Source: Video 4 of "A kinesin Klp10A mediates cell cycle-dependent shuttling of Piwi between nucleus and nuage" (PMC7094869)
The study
The authors work on dividing germ cells of the Drosophila testis (germline stem cells and their spermatogonia descendants). They ask how Piwi, a protein of the piRNA transposon-silencing pathway, behaves through the cell cycle, and whether Klp10A, a microtubule-depolymerising kinesin, matters for it.

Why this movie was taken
It is the klp10A-knockdown counterpart of a wild-type movie with the same markers. klp10A is knocked down by RNAi in the germline only. Green is GFP-Piwi; red is mCherry-alpha-tubulin (microtubules). Live confocal imaging of dissected testis tips at room temperature; single panel. Z-stacks of 6-10 planes, 0.5 µm apart; how they are displayed is not stated. Time 0 is the first frame, in late telophase/G1. The printed clock runs from 00:00 to 21:58, probably min:sec; 28 frames. Scale bar (first frame) 5 µm. The caption calls the cells spermatogonia in its heading but germline stem cells in its text. Somatic nuclei are also Piwi-positive; frames where they moved into focus were removed, so time steps may be uneven.

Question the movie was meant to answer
In knockdown cells, where is GFP-Piwi relative to the microtubules, and does its distribution or intensity change over time?

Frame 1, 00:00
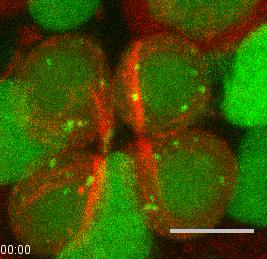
These are male germ cells near the *Drosophila* testis tip, enclosed by somatic support cells, whose large nuclei are the much brighter Piwi-positive bodies, one wedged between the lower germ cells. Piwi is a piRNA-guided protein that silences transposons in the nucleus. Other work shows that it is loaded with piRNA in the cytoplasm and imported; nuage, the perinuclear granules, houses piRNA-pathway proteins. Spermatogonia divide synchronously with incomplete cytokinesis, leaving sisters joined by ring canals. Klp10A normally shortens microtubules from their ends, so its germline loss might stabilise late spindle microtubules and alter Piwi's traffic between compartments. The somatic cells keep Klp10A.

The germ cells are now leaving mitosis. Four cells form two sister pairs, each linked by thick mCherry-tubulin bundles that narrow between the sisters, as expected for central-spindle remnants at a future ring canal. Two pairs at the same stage suggest a two-cell cyst becoming four, favouring spermatogonia over stem cells. Their round nuclei have re-formed and already hold dim, diffuse GFP-Piwi. Piwi also sits in cytoplasmic foci, probably nuage: several lie around the nuclei away from thick bundles, while a few touch or overlap the bundles, most clearly in the upper-right cell. If planes were projected, that overlap need not mean binding. One frame cannot show whether these foci persist.

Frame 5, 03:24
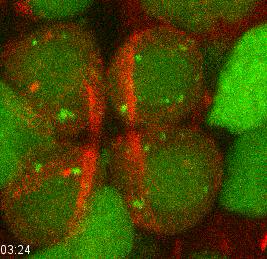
The sisters keep their thick tubulin bundles for more than three minutes, still narrowing at the future ring canals, while Piwi foci move within the cytoplasm. In the upper-right cell, the focus overlapping the bundle shifts back and forth along it, ending roughly 1 µm nearer the canal and beside the bundle rather than over it. Such movement could reflect transient microtubule association or diffusion in crowded cytoplasm. It does not cross into the sister, and most other foci remain around the nuclei, so Piwi as a whole is not gathering on the bundles.

In the upper-left cell, neighbouring foci draw together into one cluster that then persists, as sticky nuage-like granules might. In the lower-left cell, one focus separates slightly from the bundle and ends beside a compact tubulin spot, possibly a centrosome; proximity alone does not show binding. Nuclear Piwi shows no clear change, giving no visible sign yet of substantial net import.

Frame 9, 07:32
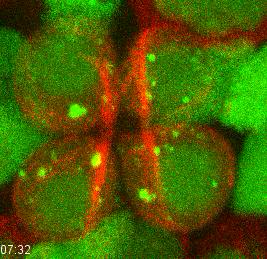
The sister cells keep their thick tubulin bundles, pinched at the presumptive ring canals, for over seven minutes. That persistence need not reflect the loss of Klp10A: in the matching wild-type movie, a stem-cell pair keeps a bright bundle for more than twenty minutes after its nuclei re-form.

Individual Piwi foci behave differently around these bundles. In the lower-left cell, the focus that lay beside the compact tubulin spot reaches the bundle edge by about 04:35 and is still there at 07:32, overlapping it. The spot meanwhile fades from view, so prolonged attachment to the bundle is more plausible than attachment to the spot, though confinement beside the bundle would look similar. In the upper-right cell, the focus near the canal instead moves away from the bundle and is lost from view, perhaps out of the imaged depth, while two small foci show up at the bundle's nuclear edge.

The upper-left cluster stays together, away from the thick bundle. The large foci look two to three times brighter at 07:32 than at 03:24, but Piwi also brightens in germ-cell and somatic nuclei from 04:35, and cells shift in depth, so Piwi accumulation is not established. Nuclear Piwi shows no clear gain over the cytoplasm.

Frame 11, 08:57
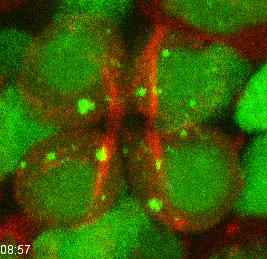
Central-spindle bundles still link both sister pairs through their presumptive ring canals almost nine minutes in. They look dimmer and somewhat thinner than at 07:32, but tubulin in the neighbouring cells dims just as much, so the sisters show no sign of losing bundle microtubules in particular.

In the lower-right cell, a large Piwi focus and its small neighbour become one rounder body by 08:14, suggesting the coalescence expected of sticky granules, although overlap in depth could mimic it. Another focus there ends about 1 µm farther from the canal but still on the bundle, with most of that shift before 08:14. The lower-left focus also stays on its bundle, strengthening the case for attachment or confinement. In the upper-right cell, a focus appears across the bundle from the nucleus, probably from another depth.

The upper-left and lower-right nuclei stand out more in Piwi, a first hint of import, but focus changes prevent a firm conclusion.

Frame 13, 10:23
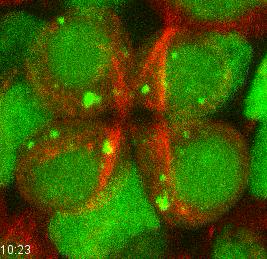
The sister cells still keep substantial central-spindle bundles past ten minutes. The lower-left bundle looks thicker and longer, but tubulin also brightens a little in the neighbouring cells, so this need not be microtubule growth. Tubulin stays dimmest at the presumptive ring canals.

Piwi foci continue to differ in their relationship to these bundles. The lower-left focus holds to its bundle's nuclear side as the field drifts, again favouring attachment or confinement. In the lower-right cell, the small focus moves farther from the canal, mostly by 09:40, then lies beside the bundle and closer to the large focus. It could have slid along microtubules before release, or simply diffused. The large focus is irregular again, so its earlier rounding did not establish full coalescence; it may be a loose cluster.

A focus that appears at the far edge of the upper-left nucleus by 09:40 probably entered from another depth. Three of the four germ-cell nuclei gain some 6–11% in Piwi while somatic nuclei stay level. That is small, but it is what the start of nuclear import would look like.

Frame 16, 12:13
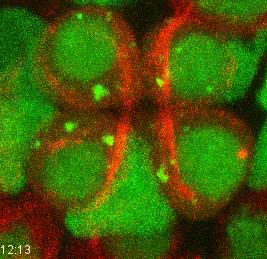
Individual Piwi foci come and go from the persistent central-spindle bundles, suggesting passing contacts more than stable anchoring. In the upper-right cell, the focus beside the bundle closes the gap by 11:06 and touches its edge through 12:13. The lower-left focus does the opposite: by 11:06 it has come off the bundle, and it stays just to the nuclear side. This weakens my earlier case for attachment and leaves confinement or a transient binding that lasted several minutes. The lower-right cluster works about 1 µm back toward the canal without crossing its bundle, while its small neighbour returns to the bundle edge. Such mixed directions argue against one-way transport, though diffusion or tilt could contribute.

The bundles remain thick after twelve minutes, with no sign of net microtubule loss. A compact tubulin spot, possibly a centrosome, appears beside the lower-right nucleus only at 12:13, probably by entering focus.

All four germ-cell nuclei now gain Piwi together, by about 5–11% since 10:23, while somatic nuclei and germ-cell cytoplasm do not. Net import into the re-formed nuclei is therefore likely, as expected for a protein that silences transposons on chromatin.

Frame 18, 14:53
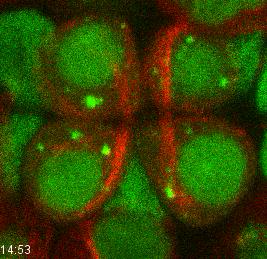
Piwi foci keep moving on and off the germ cells' persistent central-spindle bundles without gathering there. In the upper-right cell, the focus at the bundle edge overlaps the bundle by 13:13, then is no longer visible there at 14:53, having detached, dispersed or left the imaged depth. The lower-left focus ends clearly separated from its bundle, further favouring confinement over attachment. The lower-right cluster compacts and reverses course, drifting 0.6–0.9 µm away from the canal and against the bundle's edge. This reversal again fits diffusion or passing contacts better than steady transport.

The imaged depth shifts by 14:53: the wedged somatic nucleus shrinks in section, Piwi dims in nearly every nucleus, somatic ones included, and only the lower-left nucleus holds its level while its section grows. Germ-cell nuclei still stand out more sharply from their cytoplasm than at 13:13, which fits continued import, though a different section could add to it. In the smaller upper-right section, two foci lie at the nuclear periphery, as expected of nuage.

Both bundles still span their sisters near fifteen minutes. They dim together with tubulin in the neighbouring cells, so no loss of bundle microtubules is evident.

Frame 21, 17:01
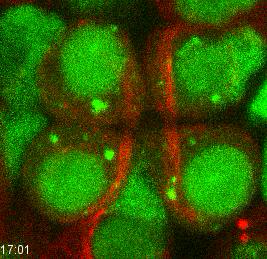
Piwi foci meet and sometimes join in the germ-cell cytoplasm, as sticky nuage-like granules would. In the lower-left cell, two foci between the nucleus and the sister cell draw steadily together and by 17:01 appear as one, probably by fusion, though alignment in depth or loss of one from focus could look the same. In the lower-right cell, the small focus and its large neighbour form a continuous, elongated body at 15:35 and 16:18, then look like two bodies again, still beside the bundle: contact without stable fusion.

In the upper-right cell, a bright focus works around the nuclear edge that faces the sister, coming almost 1 µm nearer the thick bundle. A small focus lies across that bundle from the nucleus and faint Piwi sits on the bundle itself; either could be the focus I had lost there.

The bundles persist at seventeen minutes and dim no faster than tubulin in neighbouring cells; only the upper-right one looks narrower. Piwi brightens everywhere at 15:35, somatic nuclei included, which is not import. The germ-cell nuclei nevertheless now hold roughly 2.5 times their cytoplasm's Piwi, against about 1.5 times at 00:00, so import since telophase is well supported and changes little from 15:35 to 17:01.

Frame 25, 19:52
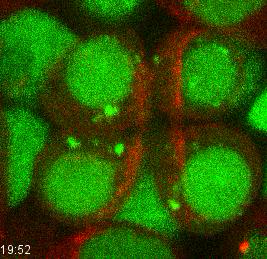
Microtubule bundles still link both sister pairs. In three of the four cells they dim by roughly a fifth, somewhat more than tubulin in neighbouring cells, so slow disassembly of the central spindle is possible, though bleaching and a depth shift could account for much of it. The lower-right Piwi body stays compact and drifts slightly farther from the canal even as tubulin around it fades, so it does not seem to need a thick bundle to persist.

In the upper-right cell, two perinuclear foci travel around the nucleus in the same rotational sense, the lower one toward the bundle and the upper one away from it. The nucleus may be turning with its nuage attached, perhaps pulled by cytoskeletal motors. By 19:52 the lower focus is fainter, but probably the same one has turned onto the bundle side of the nucleus. A small focus across the bundle moves away from it and from the canal.

Lower-left foci appear separately at 17:44, vanish, then return as an elongated body, so the earlier fusion remains unproven. Nuclear Piwi stays almost level, a few per cent either way, as if import has nearly finished or is balanced by export.

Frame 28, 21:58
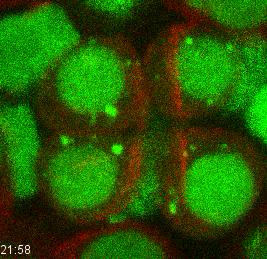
The central-spindle bundles keep dimming, but only about as fast as tubulin in the neighbouring cells, so bleaching explains most of it. The lower-left bundle does seem to loosen into finer strands, a possible start of disassembly. In the lower-right cell, a thin bundle is again traceable along the nucleus. The break-up of the wedged somatic nucleus's outline points to a depth shift. Both pairs remain linked at almost 22 minutes.

In the upper-right cell, a Piwi focus on the bundle side, probably the one that came round from the sister-facing side, travels some 2–3 µm along the nuclear edge away from the canal, mostly by 21:16, while the far-side focus barely moves. This unequal motion weakens my whole-nucleus rotation idea and favours foci moving separately over the nuclear surface. The rounded lower-left focus stays near its bundle without touching, and a faint focus overlaps the lower-right bundle only at the end.

Over the movie, single Piwi foci contact the bundles, from about a minute to about six, but never gather there, and no steady transport emerges. Nuclear Piwi has risen since telophase and is now level, yet large foci remain in the cytoplasm of three cells. In the companion wild-type movies such foci lose most of their Piwi after mitosis.

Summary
These four Klp10A-depleted germ cells form two sister pairs leaving mitosis together, probably as one spermatogonial cyst. Central-spindle microtubules link each pair through a presumptive ring canal. At 00:00, nuclei have re-formed but hold only about 1.5 times their cytoplasm's Piwi, and cytoplasmic foci, probably nuage, lie around them and on some bundles. The large foci look much brighter from 07:32, when the imaged depth also shifts, so growth is uncertain. Foci touch and leave the bundles individually, moving both toward and away from the canals without a visible crossing. The bundles last all 22 minutes. They fall to roughly half their 12:13 brightness by 21:58, but tubulin in neighbouring cells falls to about 60%, so most of this is probably bleaching; some late thinning and fraying is possible.

Nuclear import is well supported. All four nuclei gain Piwi, mainly from about 09:00 to 16:00, and reach roughly 2.5 times their cytoplasm before levelling off. Their signal rises about 1.8-fold overall, while non-sister nuclei rise little.

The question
The movie answers much of it. Piwi has three locations: cytoplasmic and perinuclear foci, a minority of foci on or beside microtubules, and nuclei. Bundle overlap is clear in the upper-right cell at 00:00 and the lower-left cell at 07:32; the lower-left contact lasts about six minutes. By 17:01 most foci lie off the bundles, with a faint overlap in the lower-right cell at 21:58. Piwi never coats the bundles, and overlap does not prove binding. Nuclear Piwi rises, yet large foci persist to the end in the upper-left, lower-left and, more weakly, lower-right cells.

The companion movies give context. In a wild-type stem-cell pair, many Piwi foci crowd around the central spindle in telophase, and the foci are much fainter by 39 minutes after anaphase, while the bundle stays bright and nuclei fill. In the Vasa movies, wild-type foci lose Piwi but keep Vasa, whereas knockdown foci keep both. Retention of Piwi in cytoplasmic foci is thus the likely effect of losing Klp10A, rather than a block to import or unusually lasting bundles. The tubulin movies compare a stem-cell pair with probable spermatogonia, staged differently, so one pair of movies cannot settle this.

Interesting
1. Piwi foci cluster and touch yet often stay irregular or separate again (lower-right cell, 10:23–17:01). They could be sticky, gel-like granules rather than freely fusing droplets. Confidence is low to moderate, given depth overlap. Faster volumetric imaging and bleaching recovery of Piwi and Vasa within the same foci would test this.

2. Sister cells differ in their foci: the upper-left cell keeps one large cluster while the lower-left cell carries several bodies. Uneven inheritance or chance clustering could explain it. The difference in visible foci is fairly clear, its cause is not. Total Piwi per cell should be measured in full volumes from metaphase onward, across many pairs.

3. Nuclei fill with Piwi while cytoplasmic foci keep theirs. Two pools may exist: free Piwi that is imported normally, and Piwi in nuage that needs Klp10A, perhaps acting on spindle microtubules, to be released. Other work places Klp10A on the germline central spindle (PMC5235350) and finds that Piwi without piRNA is not imported (PMC6958439), so foci might hold unloaded Piwi. Confidence in the coexistence is high, in the mechanism very low. Photoconverting Piwi in foci and following it into the nucleus, with and without Klp10A or after brief microtubule depolymerisation, would test it.

